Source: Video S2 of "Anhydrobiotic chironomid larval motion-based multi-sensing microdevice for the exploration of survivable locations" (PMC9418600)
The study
Larvae of the African chironomid Polypedilum vanderplanki can be dried out and later rehydrated. The authors build microdevices with electrodes and test whether these can serve to sense what the larvae do in water under different conditions.

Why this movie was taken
It belongs to the examination of a single larva before the main device was designed. One larva, with no dye or marker, lies on a glass device carrying a pair of parallel platinum electrodes, 2 h after it was put there, at 30°C. The electrode edge is the detection area; 2 V is applied and capacitance is recorded (30 Hz sampling according to the text). It is a recording of a computer desktop: on the left, a software window plots the real-time capacitance reading, with no units printed on the axes; on the right, a window shows the synchronized USB camera image of the larva. No scale bar or elapsed-time clock is visible; the larvae are about 1 to 2 mm long.

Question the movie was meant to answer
What does the larva do on the electrodes, what does the capacitance trace do, and is there any relation between the two?

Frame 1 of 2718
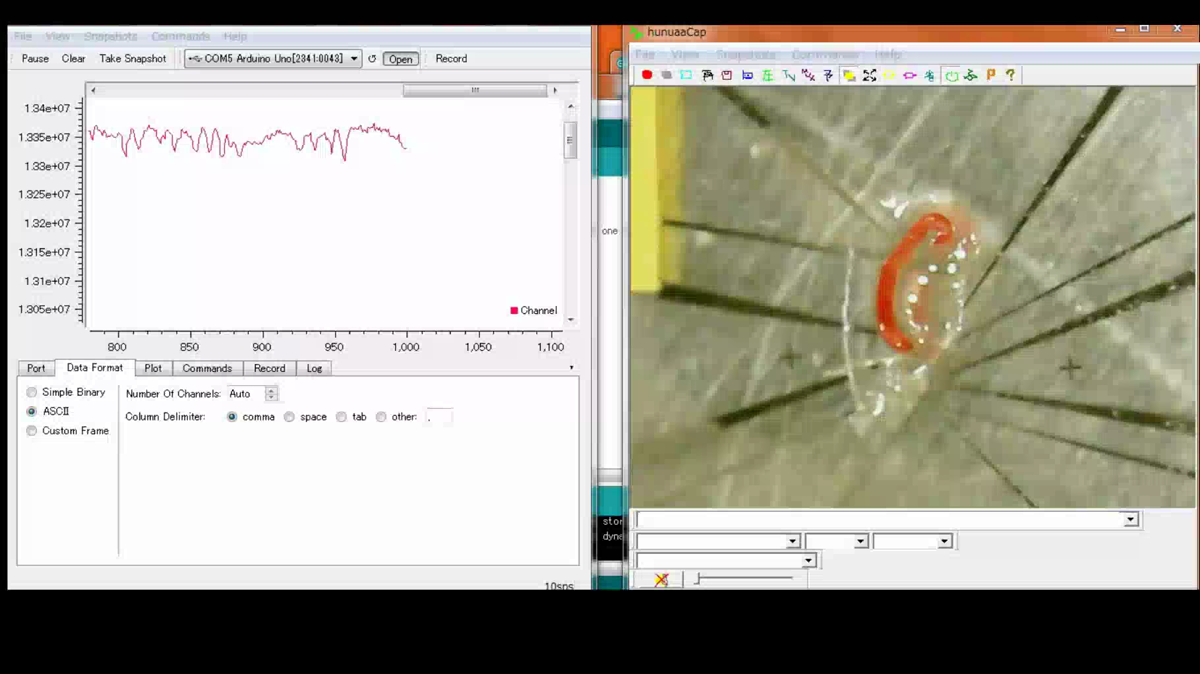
The system is one Polypedilum vanderplanki larva lying in what looks like a small pool of water over paired platinum electrodes. Chironomid larvae are typically coloured by haemoglobin dissolved in the haemolymph, probably the source of this unstained body's contrast. Body-wall muscles, patterned by the segmental nerve cord, pull against a fluid-filled body; in swimming chironomid larvae, alternating contraction of the two sides produces rapid bending. Other work shows that this species survives drying with trehalose and protective proteins, but movement requires a hydrated, metabolically active body. The experiment asks whether that movement can be read electrically: a body shifting at the electrode edge should displace water and change the local dielectric and conductive path.

The larva is now bent into a C with one end hooked more tightly, so the hydrated body is flexed, though one frame cannot show whether it is moving or which end is the head. The capacitance record leading up to this moment sits near 1.335e7, with clustered dips of about 0.2–0.3% separated by smoother stretches, and it is sagging at the latest samples. That pattern would suit bouts of bending, but electrical noise, bubbles or a shifting water edge could also contribute. Matching dips to visible bends is the test.

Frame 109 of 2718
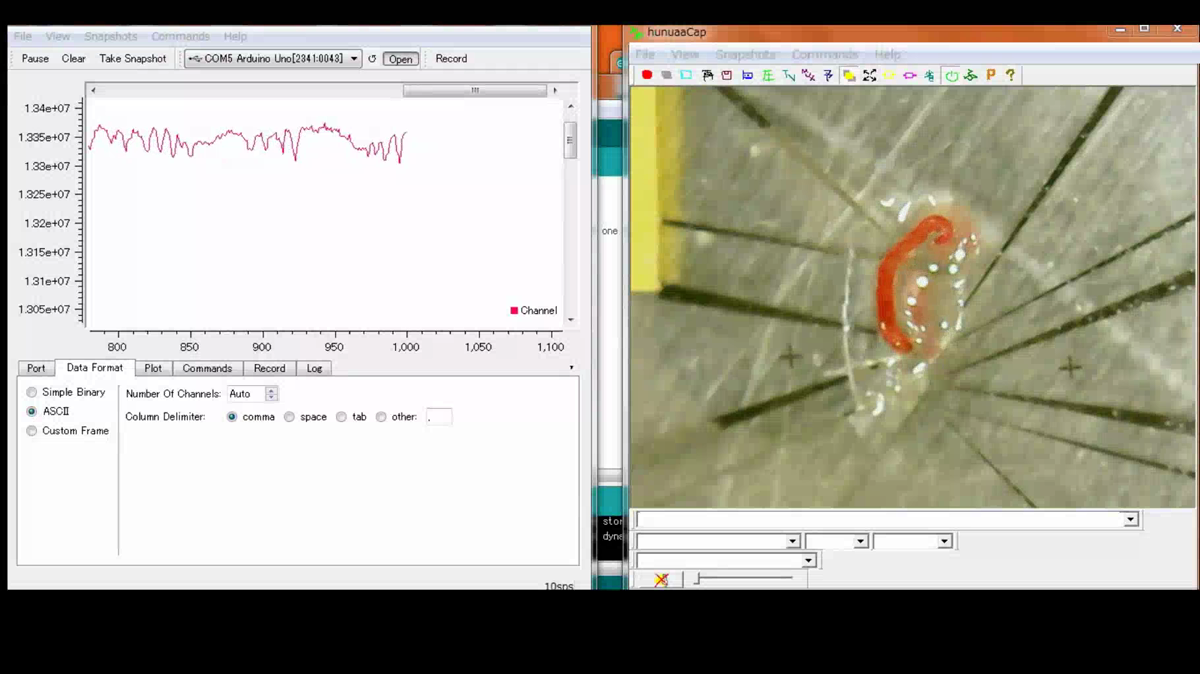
The larva begins this interval nearly motionless, then starts to flex: for about 2 s it holds its C-shape with the stretch behind the hooked end straightened, and then that stretch swings inward, outward and inward again. It keeps its place, so this is local contraction of body-wall muscle rather than swimming, in which the whole body would swing from side to side.

After its sag, the capacitance reading stays low, near 1.333e7, while the body is still, with only two small dips that have no clear flex beside them. Two deeper dips to about 1.3315e7 follow, about 1 s apart, together with the flexing, before the reading rises toward 1.336e7. About 34 samples were added, at the displayed 9–10 samples per second.

Dips of the earlier size therefore accompany modest bending, with no large change of posture. Flexing near the electrode edge probably moves water or changes body contact enough to alter the current path. A still larva does not by itself give a high reading, and a wobbling water surface or electrical noise could account for the small early dips.

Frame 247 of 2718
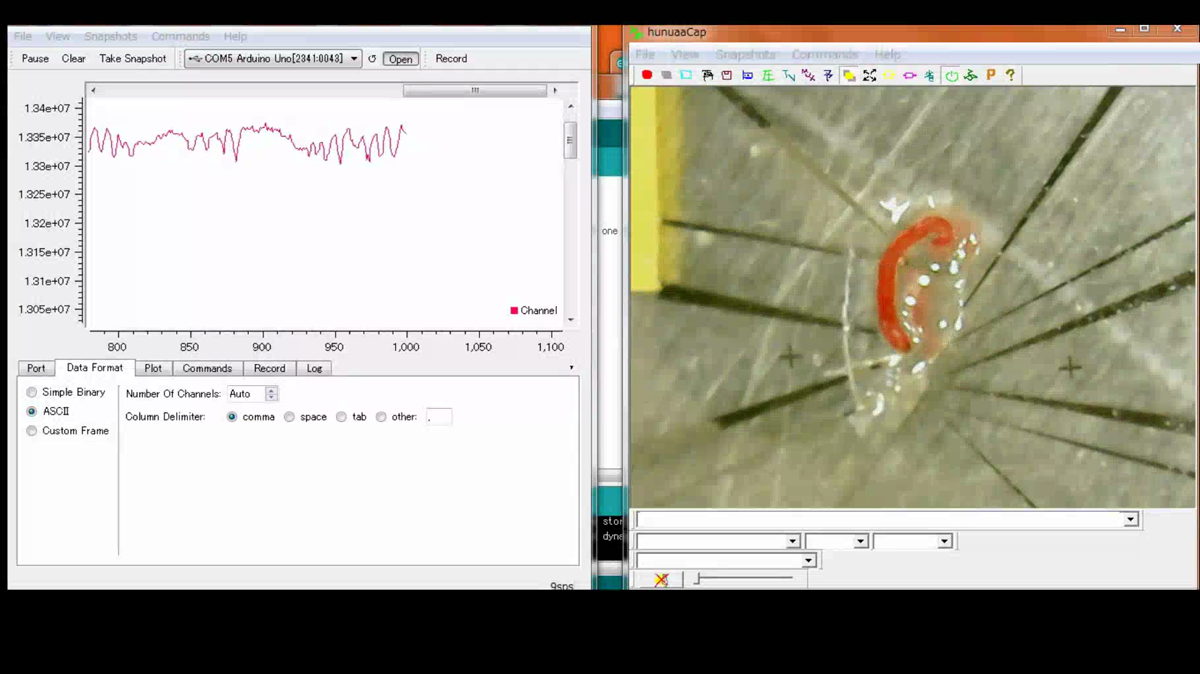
The larva continues a bout of repeated flexing while staying anchored in its C-shape. The stretch behind the hooked end swings most, inward and outward about once a second, while the less curved end barely moves. Segmental muscles are probably contracting alternately there, perhaps driven by a rhythm generator in the nerve cord.

The capacitance trace gains about 40 samples, roughly 4.5 s, with four more dips, one shallow and three to about 1.332e7, and rebounds to about 1.3365e7. Each dip has its own inward swing of the body, and each rebound its outward swing, with the camera image trailing the plot by only 0.1–0.2 s. The earlier rise was therefore one upswing within this cluster, which has now lasted about 6 s.

This cycle-by-cycle match makes electrical noise an unlikely source. It does not separate the body's own contact with the electrode from the water surface it pushes along, since both would move at the same rhythm.

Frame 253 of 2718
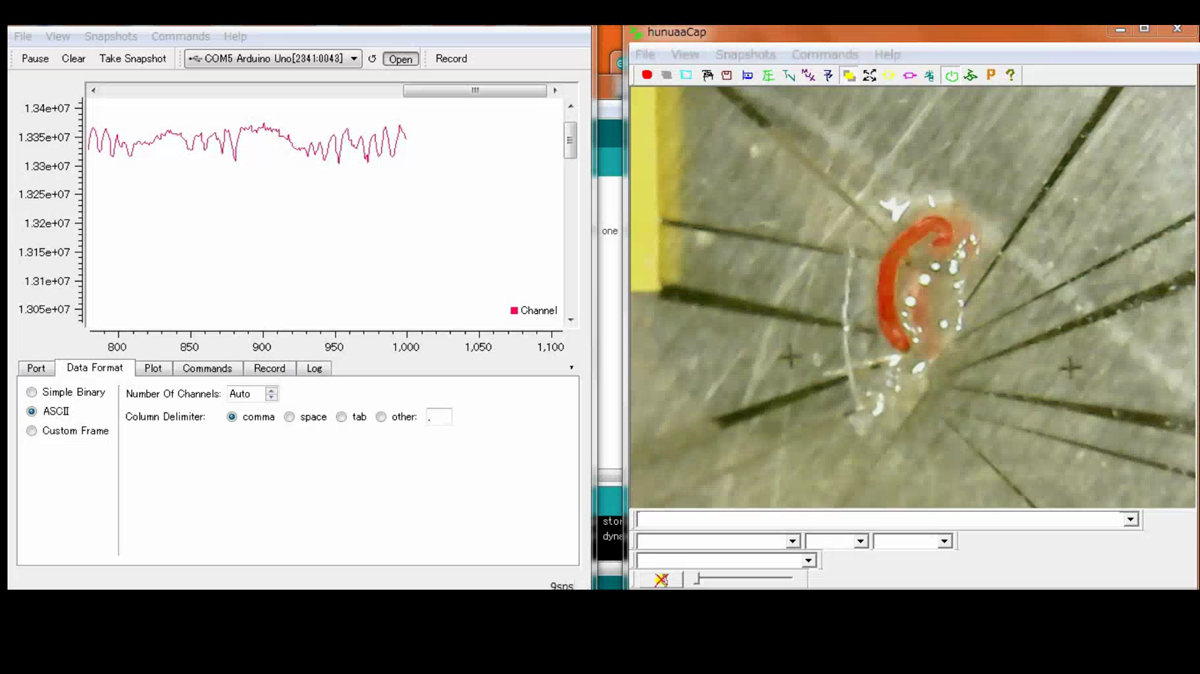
The larva is at a turning point of its flexing cycle over this very short interval, about 0.2 s judging by the one or two new samples. The stretch behind the hook has reached its outward limit, and begins only slightly to move back in, while the hooked end stays curled.

The capacitance reading keeps falling from its last peak near 1.337e7 to roughly 1.3345e7, as it did at the start of each earlier inward swing. Body-wall muscle on the inner side is probably just starting to shorten. The drop runs a little ahead of the visible bend, as expected if the camera image lags slightly behind the plot, so this moment fits the match between flexes and dips without testing it.

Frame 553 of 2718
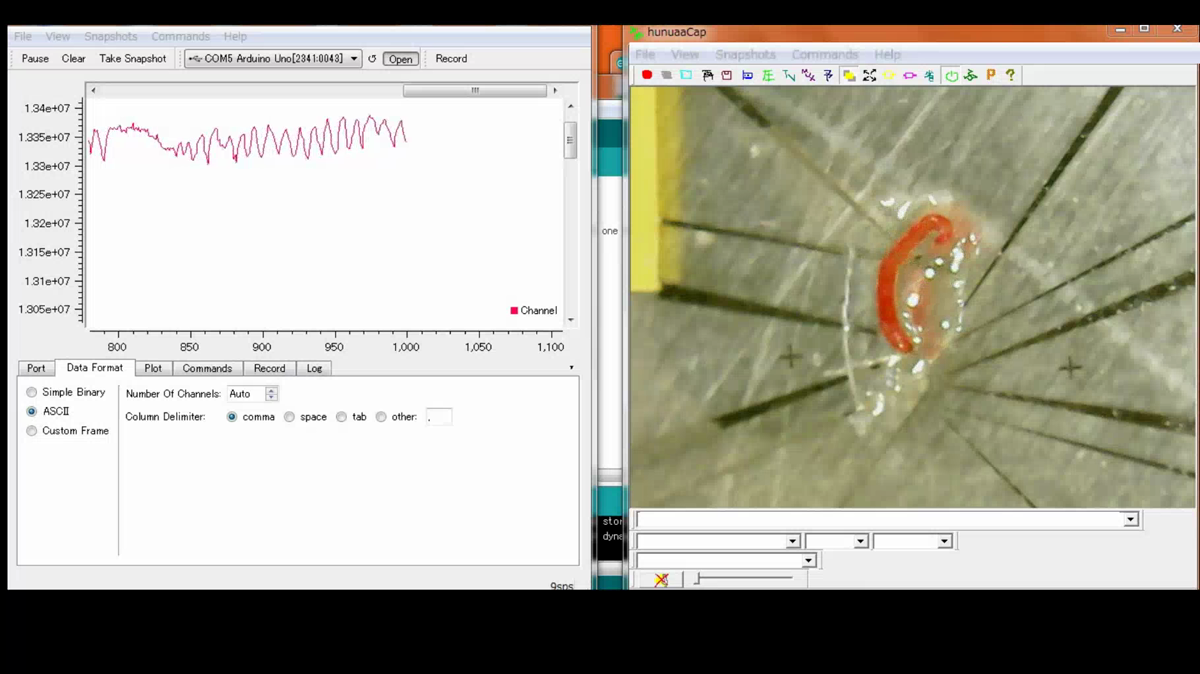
The larva settles into a steadier rhythm without leaving its place, and its flexing is a body wave: bending starts in the less curved half and runs toward the hooked end, so that successive parts swing in turn. A pattern generator in the nerve cord, activating segmental muscles in sequence, would produce this. The less curved end has a small dark tip, probably the head capsule, so the wave probably runs from head to tail. Chironomids elsewhere undulate to drive a respiratory current through their tubes (PMC9675818); this could be a related behaviour.

About 90 new samples, roughly 10 s, carry nine capacitance cycles of about 1.1 s each, each matched by one wave. The cluster, now about 16 s long, has grown from irregular dips into nearly regular swings.

Peaks climb from about 1.337e7 to 1.3385e7 and the troughs also rise, with shallower swings near the end. Over the same time the stretch behind the hook comes to work further outward on average, which probably explains much of the rise, although slow water or electrical drift could add to it.

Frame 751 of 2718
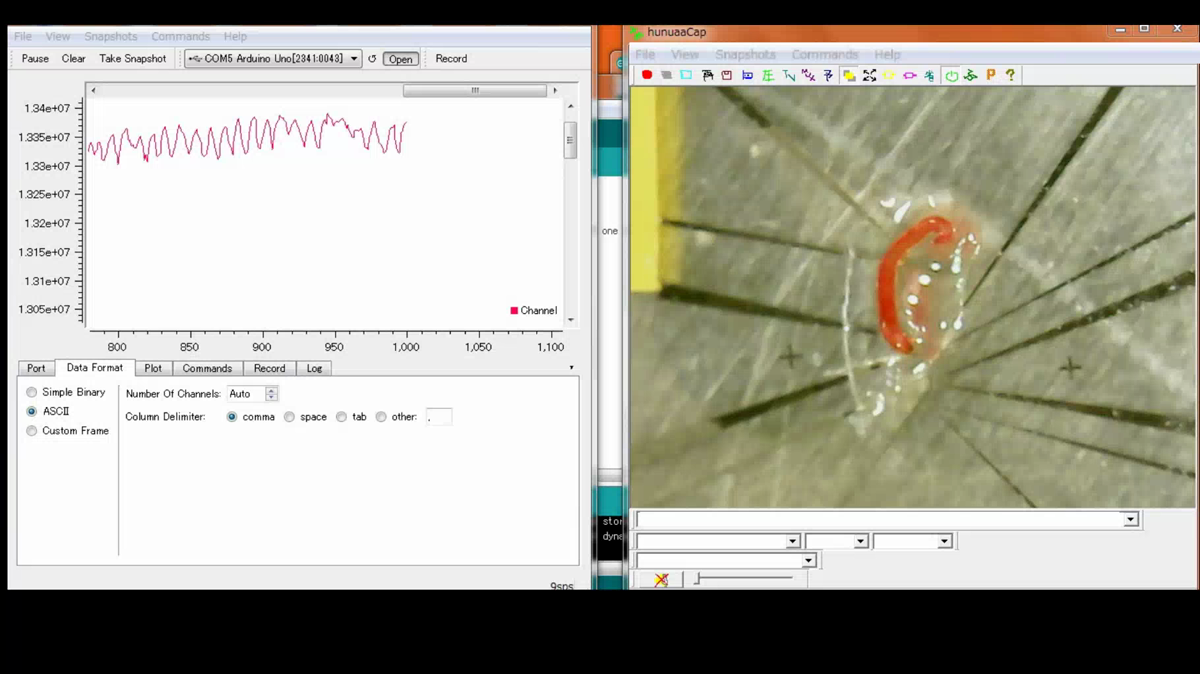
The larva breaks off its rhythmic flexing for about 2 s and then starts again, as expected if a nerve-cord rhythm generator runs in bouts. The stretch behind the hook swings outward into a rounded arch and is held there, almost motionless, while the capacitance reading peaks near 1.339e7 and carries only small ripples. The stretch then eases back inward as the reading declines raggedly to about 1.335e7, and swings return at about one every 1.0–1.4 s, with troughs near 1.333e7. About 60 new samples, roughly 6–7 s, were added.

During the hold the reading stays at the tops of the earlier swings, and the body holds the same outward position it reaches at each of those tops. The high reading therefore seems to follow the arched posture, and each inward flex pulls it down. The slow rise noted earlier has also ended.

Body and reading stop and restart together, which argues against steady electrical interference. The water pushed along by the body may still carry part of the signal.

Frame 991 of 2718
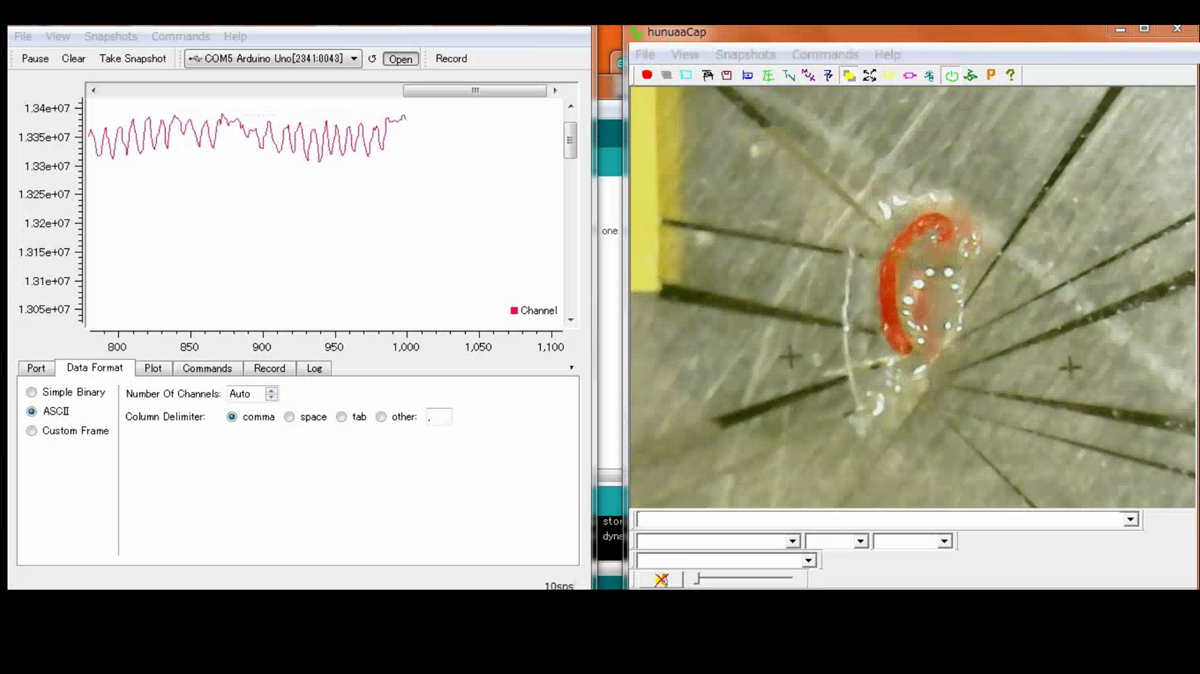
The larva's restarted body wave quickens, then stops abruptly, as expected if a nerve-cord pattern generator varies both bout length and rate. Over about 75 new samples, roughly 8 s, the capacitance swings shorten to 0.8–0.9 s each and deepen, with troughs near 1.331e7, before the last two lengthen again to about 1.0–1.1 s. Each has one inward flex. After the last dip the reading jumps to about 1.338e7 and stays there with small ripples for around 1.5 s.

The larva stops with the stretch behind the hook at its outward limit, eases into a rounded arch and holds it nearly still, with the end curled inward. Muscle tone probably keeps this posture in place of rhythmic contraction. The reading again sits at the top of the swings while the body sits where it does at each of those tops, strengthening the link between an outward arch and a high value. The body or the water rearranged around it could set that level.

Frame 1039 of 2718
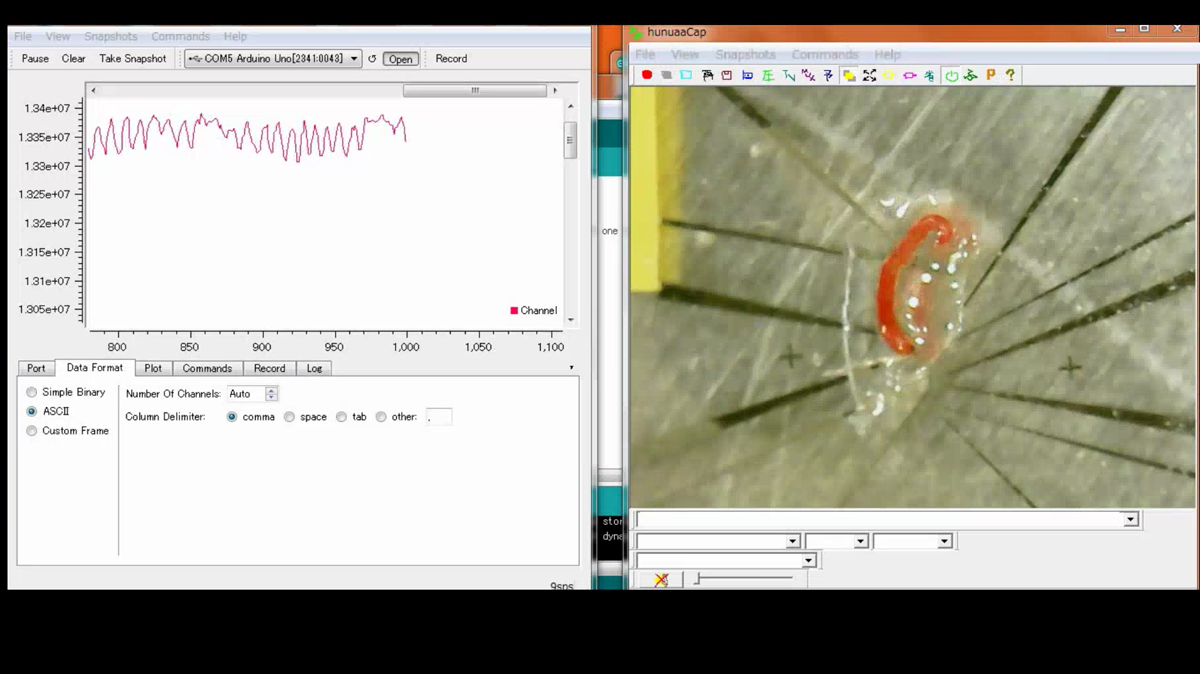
The larva ends its roughly 2 s pause and starts its wave again. For the first 0.6 s or so it still holds the rounded arch from the plateau. The stretch behind the hook then flexes slightly inward and swings out again, and by the end is swinging inward once more, further than before, giving a more oblique line with a bend at midbody. The rhythm generator in the nerve cord probably comes back on with a weak stroke followed by a full one.

The capacitance reading follows both strokes: a shallow dip to about 1.336e7 with the small flex, a rebound to about 1.3385e7 as the body swings out, then a steep fall to about 1.334e7 with the larger inward swing. Dip depth therefore grows with the size of the flex here. A small delay between plot and camera blurs the exact timing, but the order and sizes agree.

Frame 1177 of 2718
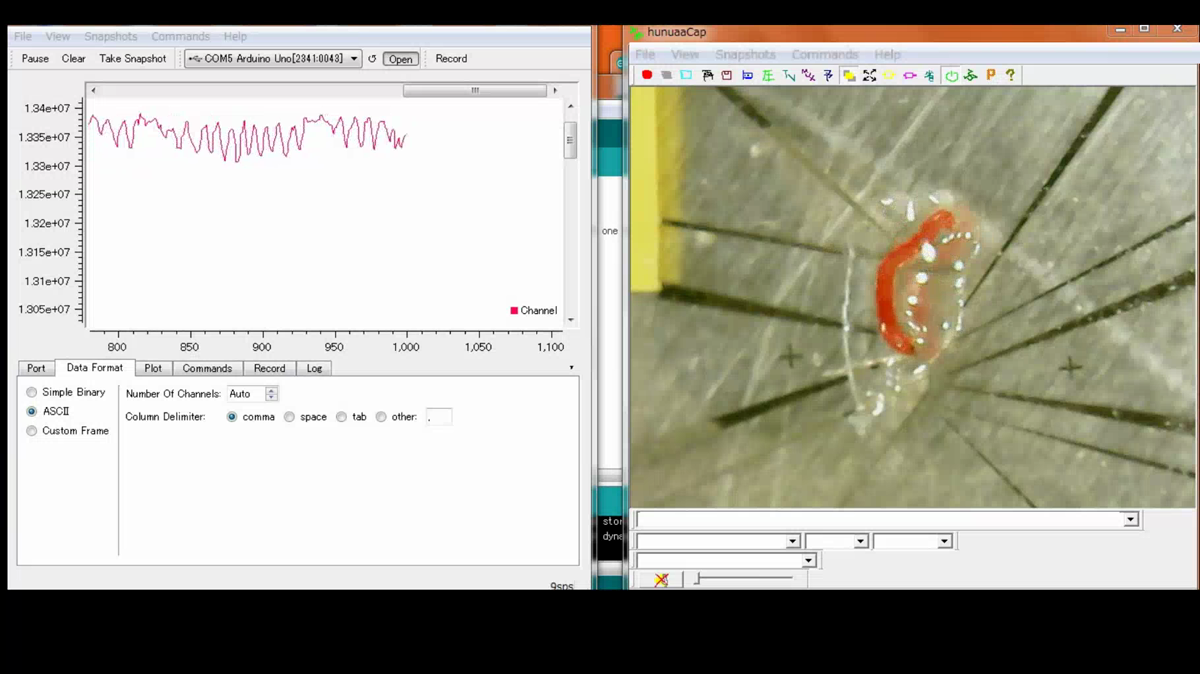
The larva runs its rhythm for about 3.5 s, then interrupts it with its largest visible movement so far. About 43 new samples, roughly 4.5 s, begin with three capacitance swings of about 1.0–1.1 s each, between 1.334e7 and 1.338e7, each with one inward flex of the stretch behind the hook. The hooked end then uncurls and reaches outward within about 0.3 s, giving the body a shallow S, and partly bends back over. Muscles on the outer side of the curl probably shortened as those on the inner side relaxed. The less curved half stays put.

During the reach the swings collapse into small ripples around 1.3335–1.3355e7, without returning to the top. The uncurling draws the stretch behind the hook further inward than any flex and keeps it there, the position that goes with low readings during the rhythm. The low level therefore fits the posture, while the small ripples show that movement of the free end itself has little effect. The reach is probably a separate motor act from the wave, and displaced water may contribute to the level.

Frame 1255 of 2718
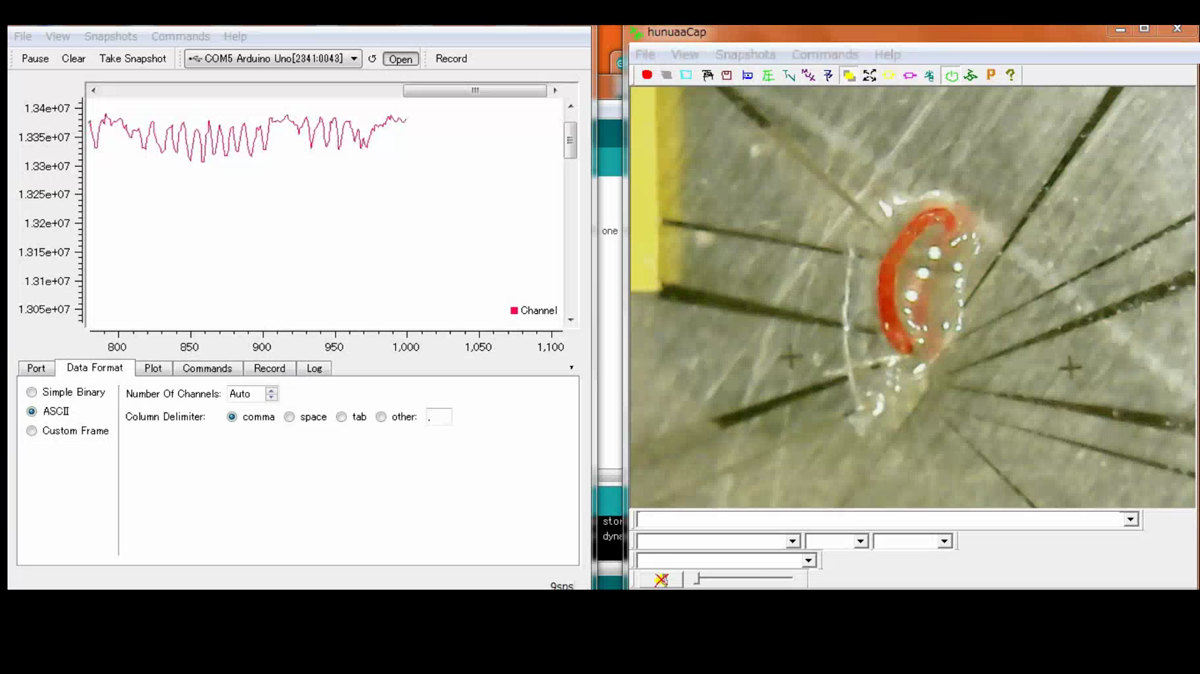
The larva ends its reach by bending back into a rounded C and then rests, probably as the inner-side muscles of the curl shorten again and hold a steady tone. Within the first half second or so the stretch behind the hook swings outward and the midbody kink smooths out, and the free end curls back over. For the rest of the interval the end closes a little further while the stretch behind it rounds slowly into an arch, without any rhythmic flexing.

About 25 new samples show the capacitance reading climbing unevenly from about 1.335e7 to 1.338e7 in step with that outward swing. The plateau then carries only small ripples.

The rounded arch also accompanied the plateau near frame 991, and each peak of the rhythm comes with the same outward position. Geometry at the electrode is therefore the simplest reason for the high value, with rest giving only its steadiness. Slow settling of the displaced water could explain the slow end of the climb.

